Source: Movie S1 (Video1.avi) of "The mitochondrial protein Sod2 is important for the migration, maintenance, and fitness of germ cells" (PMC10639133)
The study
The authors make zebrafish embryos lacking both maternal and zygotic Sod2, an enzyme that detoxifies reactive oxygen species in mitochondria, and test what this does to migrating cells, including primordial germ cells, which migrate as single cells to where the gonad develops.

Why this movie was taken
It compares single germ cells in two living MZsod2STOP (mutant) embryos. Left: embryo injected with sod2 mRNA, directing Sod2 expression to the germ cells. Right: embryo injected with control mRNA. Cell fronts point up. The greyscale signal is most likely the EGFP-F' transgene labelling germ cell membranes (the legend does not name it). Yellow asterisks are added by the authors to point at blebs, a type of protrusion. High-magnification imaging (63x objective), one frame every 5 s; the printed clock runs from 0 to 145 s. No scale bar is visible.

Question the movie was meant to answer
How do the number and position of blebs around the cell compare between mutant germ cells given sod2 mRNA and those given control mRNA?

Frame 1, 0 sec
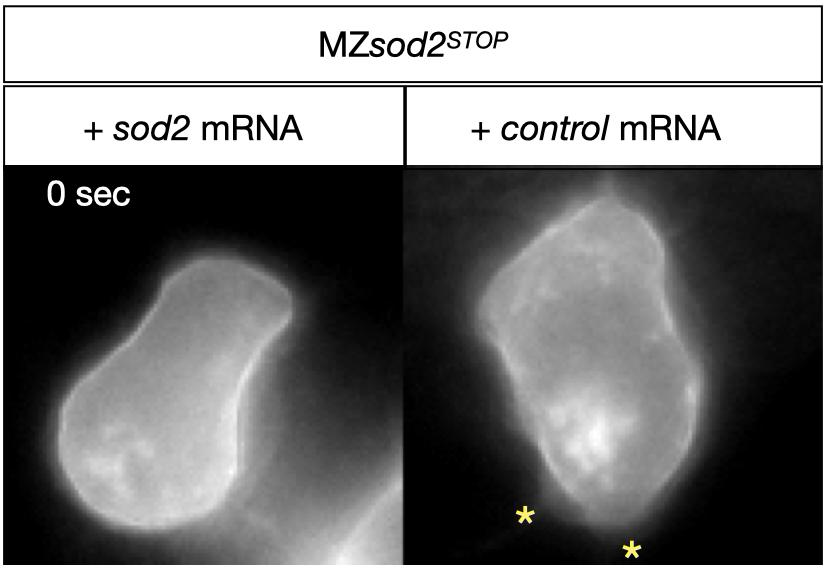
Zebrafish primordial germ cells crawl individually through the embryo toward the future gonad, and they advance mainly by blebbing. From other work, actomyosin contraction raises pressure inside the cell, the plasma membrane detaches from the cortex or the cortex yields locally, and cytoplasm flows into the bulge. A new cortex then forms beneath the membrane and stabilises or retracts it. These cells focus blebs at the front even without a chemokine signal, which orients rather than creates the polarity; linkers such as Ezrin accumulate at the rear and hold the membrane down there (PMC8260996). Both cells here come from embryos lacking Sod2, which converts mitochondrial superoxide to hydrogen peroxide. The comparison asks whether restoring Sod2 in the germ cells changes how many blebs form and where.

The rescued cell already looks polarised, with a narrower, blunt-ended front and a broad, smooth rear without marked blebs. The control-mRNA cell is more angular, tapering to a tip in front, and the authors mark two blebs at its rear, where the outline ends in a dim bulge. Both cells hold bright membrane clusters toward the back, probably the Golgi, which sits at the rear of these cells and takes up the same membrane label (PMC4397908). Rear blebs would suggest weakened confinement of protrusion to the front, although normal germ cells probably make a few, driven by rear myosin (PMC7588466), and one frame cannot show whether these are growing or retracting.

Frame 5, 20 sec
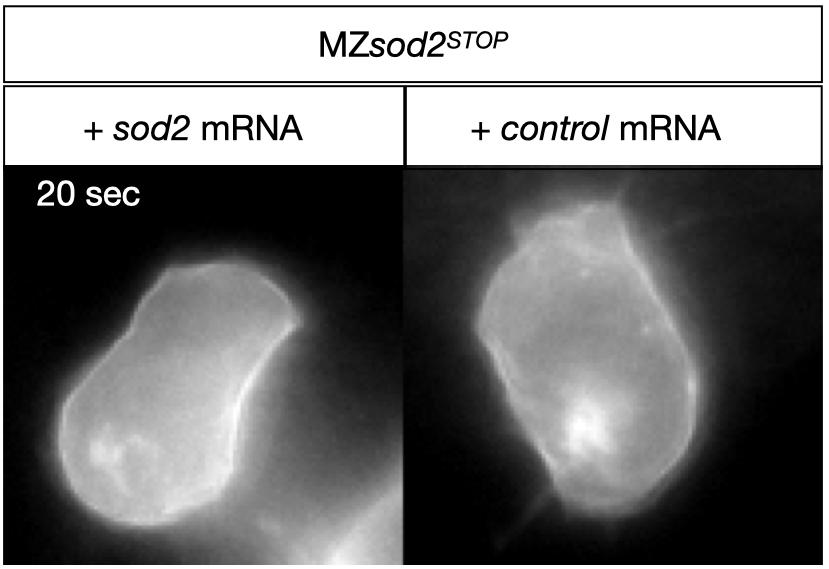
The Sod2-deficient control cell is converting its marked rear bulges into a broader, rounded rear within 10 to 15 s. Cytoplasm seems to fill the space between the narrow tail and the first bulge, and the rear margin then sharpens and draws slightly forward as the authors' marks disappear. That fits blebs inflating, merging and being stabilised by new cortex, although the F-actin that would prove it is not labelled. A thin membrane thread trails from the rear side, probably a retraction fibre still attached to the surroundings.

The same cell remains active in front: its shoulder on one flank flattens while the tip widens and a faint bulge appears on the opposite side. Protrusion is therefore occurring at both ends, as expected if the rear membrane or cortex yields too easily.

The rescued cell confines its change to the front, where a small bump widens one shoulder; its rear stays smooth. Neither cell clearly advances.

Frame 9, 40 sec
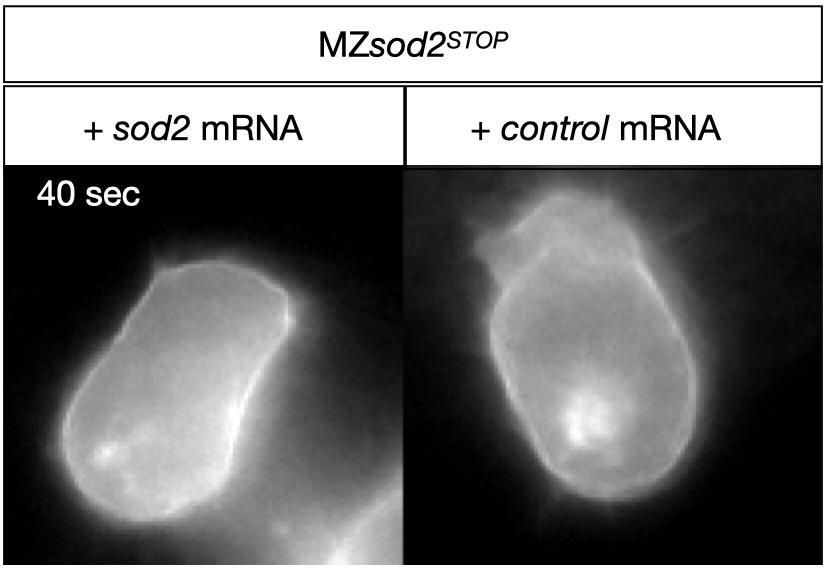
The Sod2-deficient control cell has shifted its activity to the front. By 30 s a curved, membrane-bright boundary separates the rounded cell body from a paler cap. The cap then spreads sideways into a ragged lobe, and between 35 and 40 s its slanted tip rounds into a dome, the front margin having advanced by about 4% of the cell's length. This fits cytoplasm entering a front bleb. Because the label is probably membrane-bound, the boundary is more likely folded membrane at a constricted neck, or the edge of the cell body seen through the bleb, than the old cortex itself. The lobe's fine spikes are probably filopodia or adhesive threads.

Its rear meanwhile stays smooth and draws forward by a further 3% or so of its length as the trailing thread fades, probably through cortical contraction, which could also help drive cytoplasm forward. Rear blebbing in this cell is therefore episodic, not continuous.

The rescued cell merges its front bulge with its body: the notch on one flank fills out and the neck straightens, consistent with cytoplasm entering a stabilised protrusion. Its rear remains bleb-free and it barely advances.

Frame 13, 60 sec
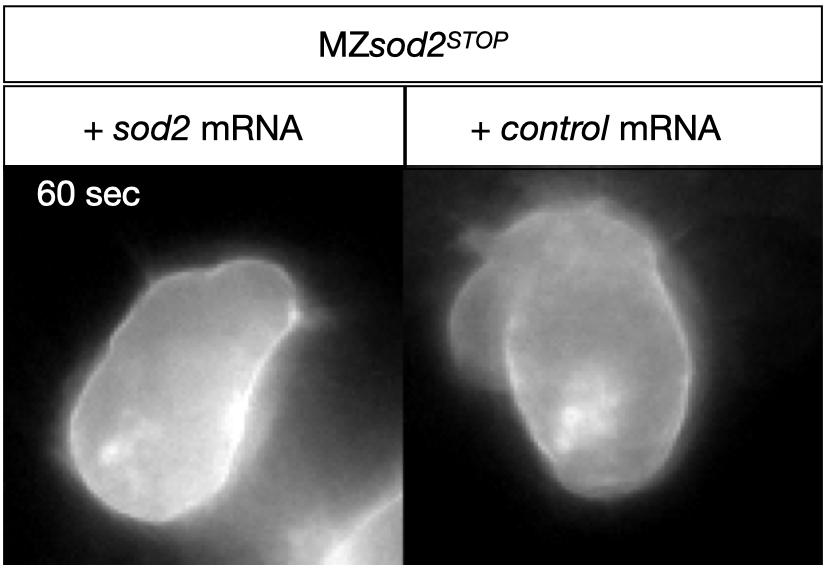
The Sod2-deficient control cell now blebs from its flank, away from the leading edge. The flank is smooth at 50 s, carries a round bulge just behind the front lobe by 55 s, and by 60 s that bulge has spread well toward the rear, growing by about half in outline area. Such fast, smooth rounding fits pressure-driven inflation, with the widening base suggesting that membrane is peeling further from the cortex. As the flank inflates, the front cap gives way: its margin draws back by about 3% of the cell's length from its furthest reach at 45-50 s, and the boundary beneath it fades. Germ cells keep their volume during blebbing, so a new bleb fills at the expense of other regions (PMC6391022); here the flank probably became the easier outlet for cytoplasm.

The rescued cell blebs too, but only in front: its leading corner sharpens at 45 s, rounds by 50 s and becomes a distinct small bulge by 60 s, while flanks and rear stay smooth. Fine threads now run from both front corners, the first since about 40-45 s and the second, beside the new bulge, since about 55-60 s; they may be filopodia or attachments to the surroundings. Sod2 thus does not abolish blebbing here; the visible difference is where blebs form.

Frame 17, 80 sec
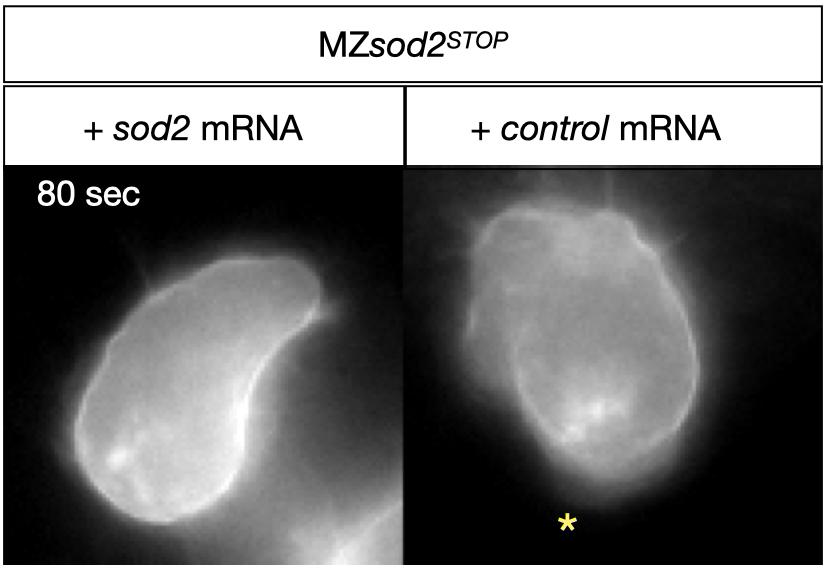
The Sod2-deficient control cell is drawing in its flank bleb while a new bulge, marked by the authors, appears over its rear. The flank bleb keeps spreading rearward and is largest at 65-70 s, although its front-facing margin is already flattening; that margin turns concave by 75 s, and by 80 s the bleb has lost about half its area, partly absorbed into the front lobe. This stepwise angular shrinkage fits a contractile cortex rebuilt under the bleb membrane. From 70 s the rear edge softens, and by 80 s a dim crescent lies outside the bright body outline at the authors' mark. Its outer edge hardly moves backward; the crescent opens mainly because the body outline draws forward inside it. The rear membrane may therefore be left behind, detached, as the body contracts, rather than being blown far outward. Cytoplasm returning from the flank could fill this pocket, but an independently weakened rear cortex would look similar, and softening focus leaves its extent uncertain. The front lobe also rounds out beside the shrinking flank bleb, so protrusion remains divided between sites.

The rescued cell turns its single front bleb into a longer, smooth protrusion: the notch disappears and the tip extends to one side by about 5% of the cell's length, while the rounded rear follows by only about 2%. Its body is elongating rather than fully translocating.

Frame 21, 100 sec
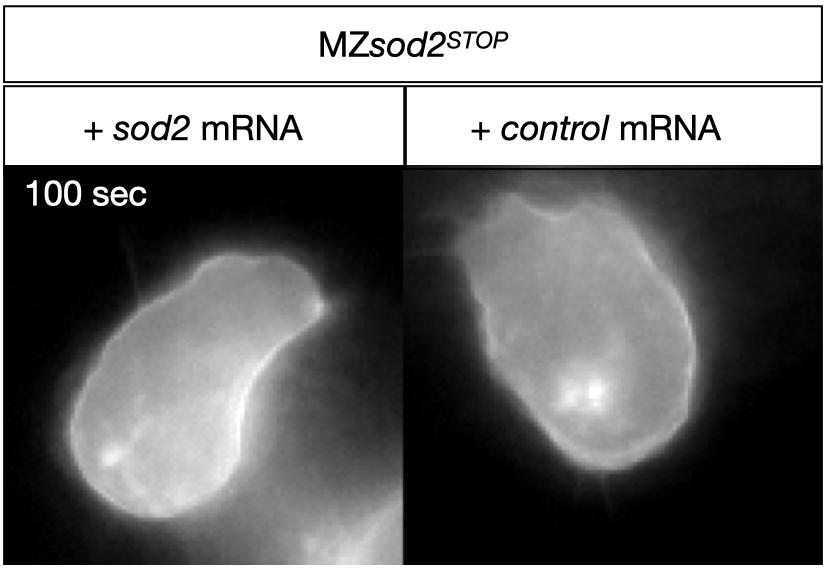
The Sod2-deficient control cell resolves both ectopic blebs and becomes a single, elongated body again. Its flank bleb sinks into the body outline by 90 s, leaving a slightly scalloped margin that fits contraction of a rebuilt cortex. The marked rear bulge persists to 90 s, then a crisp, tapered rear replaces it by 95 s, with fine threads behind that are probably retraction fibres. The bright membrane cluster now has clear cytoplasm behind it, suggesting the body partly filled the bulge while its outer edge drew in. Focus also shifts between 90 and 95 s, so this abrupt change cannot time the retraction. In front, the lobe splits into two corners around a concave edge, with threads extending from one side, so the leading end remains irregular.

The rescued cell adds a small shoulder bulge beside its leading tip from 90 s, probably a new front bleb. Its rear and flanks stay smooth and the rear hardly moves, so its protrusion is still confined to the front.

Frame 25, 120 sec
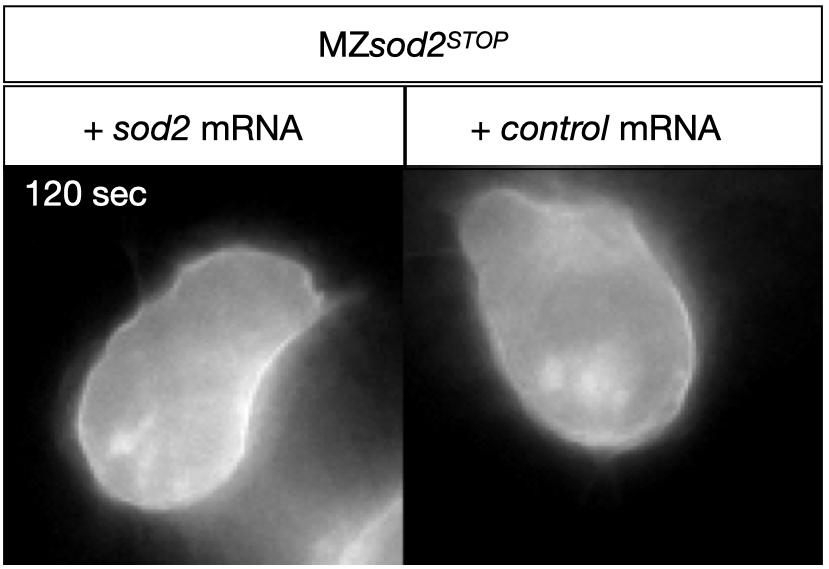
The Sod2-deficient control cell has returned to front-only protrusion, so its loss of confinement is intermittent. One corner of its split front rounds into a smooth bleb between 105 and 120 s, while the notch beside it is brightest at 110-115 s, probably where membrane is folded or still held at the bleb base, and dims as it grows shallower. The scalloped flank left by the earlier bleb smooths out, and the rear draws forward by about 5% of the cell's original length and rounds without new bulges. Rear contraction, probably driven by actomyosin, could help push cytoplasm into the front. The bright membrane cluster spreads into separate spots, and a darker round area, perhaps the nucleus, shows more clearly ahead of it, but drifting focus could contribute.

The rescued cell expands its shoulder bulge across the front by 110 s, making a broad dome, which supports the earlier reading of a new front bleb. By 120 s a small notch separates the dome from the corner, where the thread present since about a minute into the movie is still attached and reaches further out. Front threads in these cells normally last about half a minute (PMC4397908), so this one is more likely an attachment than an exploring filopodium. The rear, paused since about 80 s, edges forward again, still bleb-free, so the whole cell shifts forward by about 2% of its length.

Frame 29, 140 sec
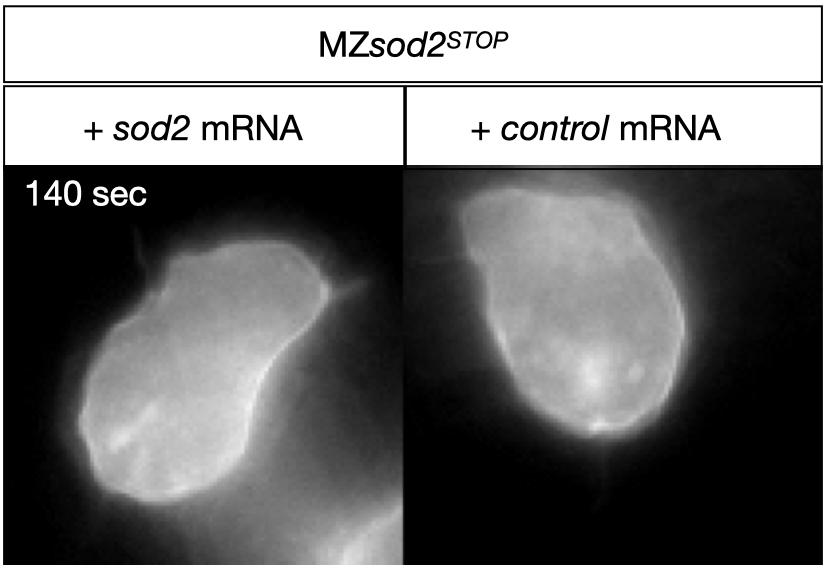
The Sod2-deficient control cell is merging its front bleb into a broad leading edge while its rear contracts. The corner bleb keeps its dome, above a now shallow notch, until about 130 s; the notch then fills, and by 140 s the front is nearly flat. A kink persists where the bleb meets the flank, probably marking its old base. The rear draws forward and narrows without new bulges, so front-only protrusion continues. From 125 s, a bright membrane spot sits at the rear tip, above a faint trailing thread; membrane is probably gathering around a retraction fibre as the surface shrinks, although folding would look similar.

The rescued cell redirects its front toward the threaded corner: the dome flattens by 130 s, the notch there is filled by 135 s, and a smooth lobe rounds out by 140 s, consistent with renewed cytoplasmic inflow. The opposite shoulder becomes more angular above an indented flank, where the older thread is attached; the front has moved past this thread, which may be holding the flank back. Its rear edges forward slightly, becoming a little angular but still bleb-free. At this moment the two cells look alike in bleb placement; the earlier flank and rear blebs distinguish them.

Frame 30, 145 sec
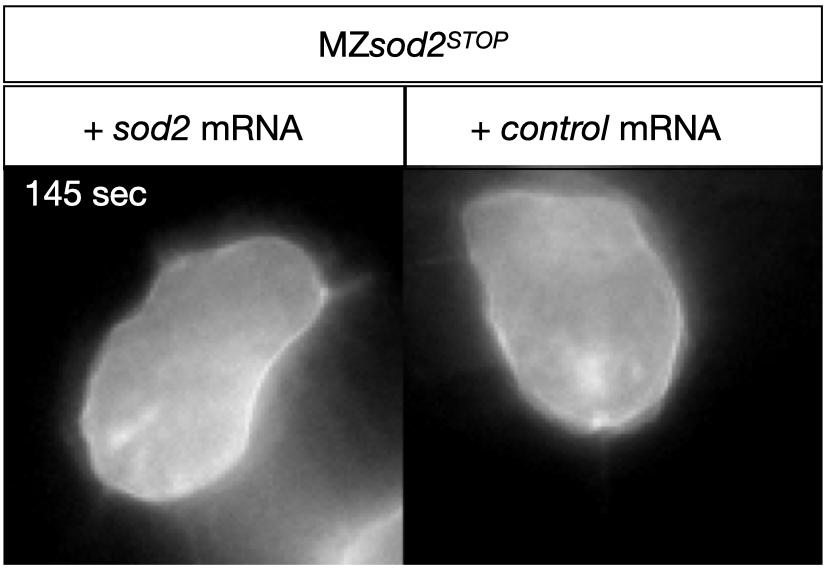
The rescued cell keeps inflating its leading lobe: the front margin bulges slightly further into a smooth dome beside the threaded corner, while the rear stays nearly still and bleb-free. This continues the cytoplasmic inflow proposed at 140 s.

The Sod2-deficient control cell is finishing its bleb-to-front conversion. The kink at the old bleb base nearly straightens, so front and flank now form one continuous outline, as expected if the new cortex is merging with the old. A faint, slightly angular rim appears outside the bright outline on one side of its rear. It could be a nascent rear bleb, but a wild-type germ cell in the paper's companion movie carries a similar dim, unmarked rim along one flank, so the rim alone does not identify one.

Across the movie, the control cell bulged at rear, front, flank, rear and front again, with overlaps, whereas the rescued cell blebbed only in front. That fits Sod2 helping confine blebs to the front, perhaps through cortical contractility or membrane attachment, neither of which is labelled. One cell per condition cannot establish a general difference in bleb number.

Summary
Zebrafish germ cells migrate by blebbing: from other work, contraction-driven pressure bulges membrane where cortex or attachment yields, then new cortex stabilises or retracts the bulge. The Sod2-deficient control cell moves this activity around its surface. Two marked rear blebs at 0 s give way to a rounded rear by 20 s. A front cap spreads by 40-50 s, then draws back as a flank bleb inflates from 55 s. The flank bleb is largest at 65-70 s and shrinks to a remnant by 90 s, while a dim rear crescent, marked by the authors from 70 to 90 s, opens as the body outline pulls forward inside it. Both ectopic bulges are gone by about 95 s. A front-corner bleb then grows by 120 s and merges into a broad leading edge by 145 s, while the rear draws forward.

The sod2-rescued cell bulges only in front: at about 20 s, 50-60 s, 90-110 s and 130-145 s. Several bulges are absorbed into its leading end, while flanks and rear stay free of blebs and the cell advances by roughly a tenth of its length. Cortex and pressure are unlabelled, so the mechanism is inferred.

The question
The movie answers the question partly: clearly for position in these two cells, weakly for number. The control-mRNA cell blebs at its rear (0-10 and 70-90 s), flank (55-85 s) and front (30-50 and 105-130 s), whereas the rescued cell blebs only in front. I count roughly four ectopic blebs in the control cell and none in the rescued cell. Front bulges are more similar, about two or three against four, so the extra control blebs are mainly ectopic. Merging bulges, blurred edges and one focal plane make these counts approximate; the second rear bleb is the least certain, because its outer edge hardly moves backward and focus softens with it. Normal germ cells also show some successive blebs at opposite ends, probably driven by rear myosin (PMC7588466), so rear blebs differ in degree, not kind. One cell per condition cannot establish a general effect.

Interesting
First, bleb sites in the control cell seem to take turns: the front cap draws back as the flank bleb inflates, and the rear crescent opens as the flank bleb shrinks. Germ cells keep their volume while blebbing (PMC6391022), so sites could compete for the same cytoplasm, or the cortex could fail locally and independently. Confidence is moderate for the cap-to-flank exchange and low for flank-to-rear. Volumetric imaging with F-actin and myosin reporters, plus local laser ablation of cortex, could test this.

Second, the control cell's rear moves forward by about a quarter of the cell's initial length, against about a tenth in the rescued cell, yet its front tip barely advances, so the cell shortens. Its rear contractility may be intact but poorly coupled to forward protrusion. Confidence is moderate for the shortening, barring changes in focus or tilt out of the plane, and low for the cause. Three-dimensional tracking and myosin imaging would help. Membrane attachment is another candidate: in the paper's companion movie a wild-type cell given neomycin, which binds PIP2, also has marked rear blebs, and polar PIP2 and linkers are known ways to keep blebs at the front (PMC7588466).

Third, the rescued cell's last lobe grows beside a corner bearing a thread present since about 55-60 s, longer than front filopodia usually last (about 28 s, PMC4397908). A second thread, seen from about 40-45 to 140 s, ends up at an indented flank as the front moves past it. The corner thread could anchor the front and steer inflation, or both could be passive attachments. Confidence is low. Severing them by laser, or imaging E-cadherin there, could distinguish these.

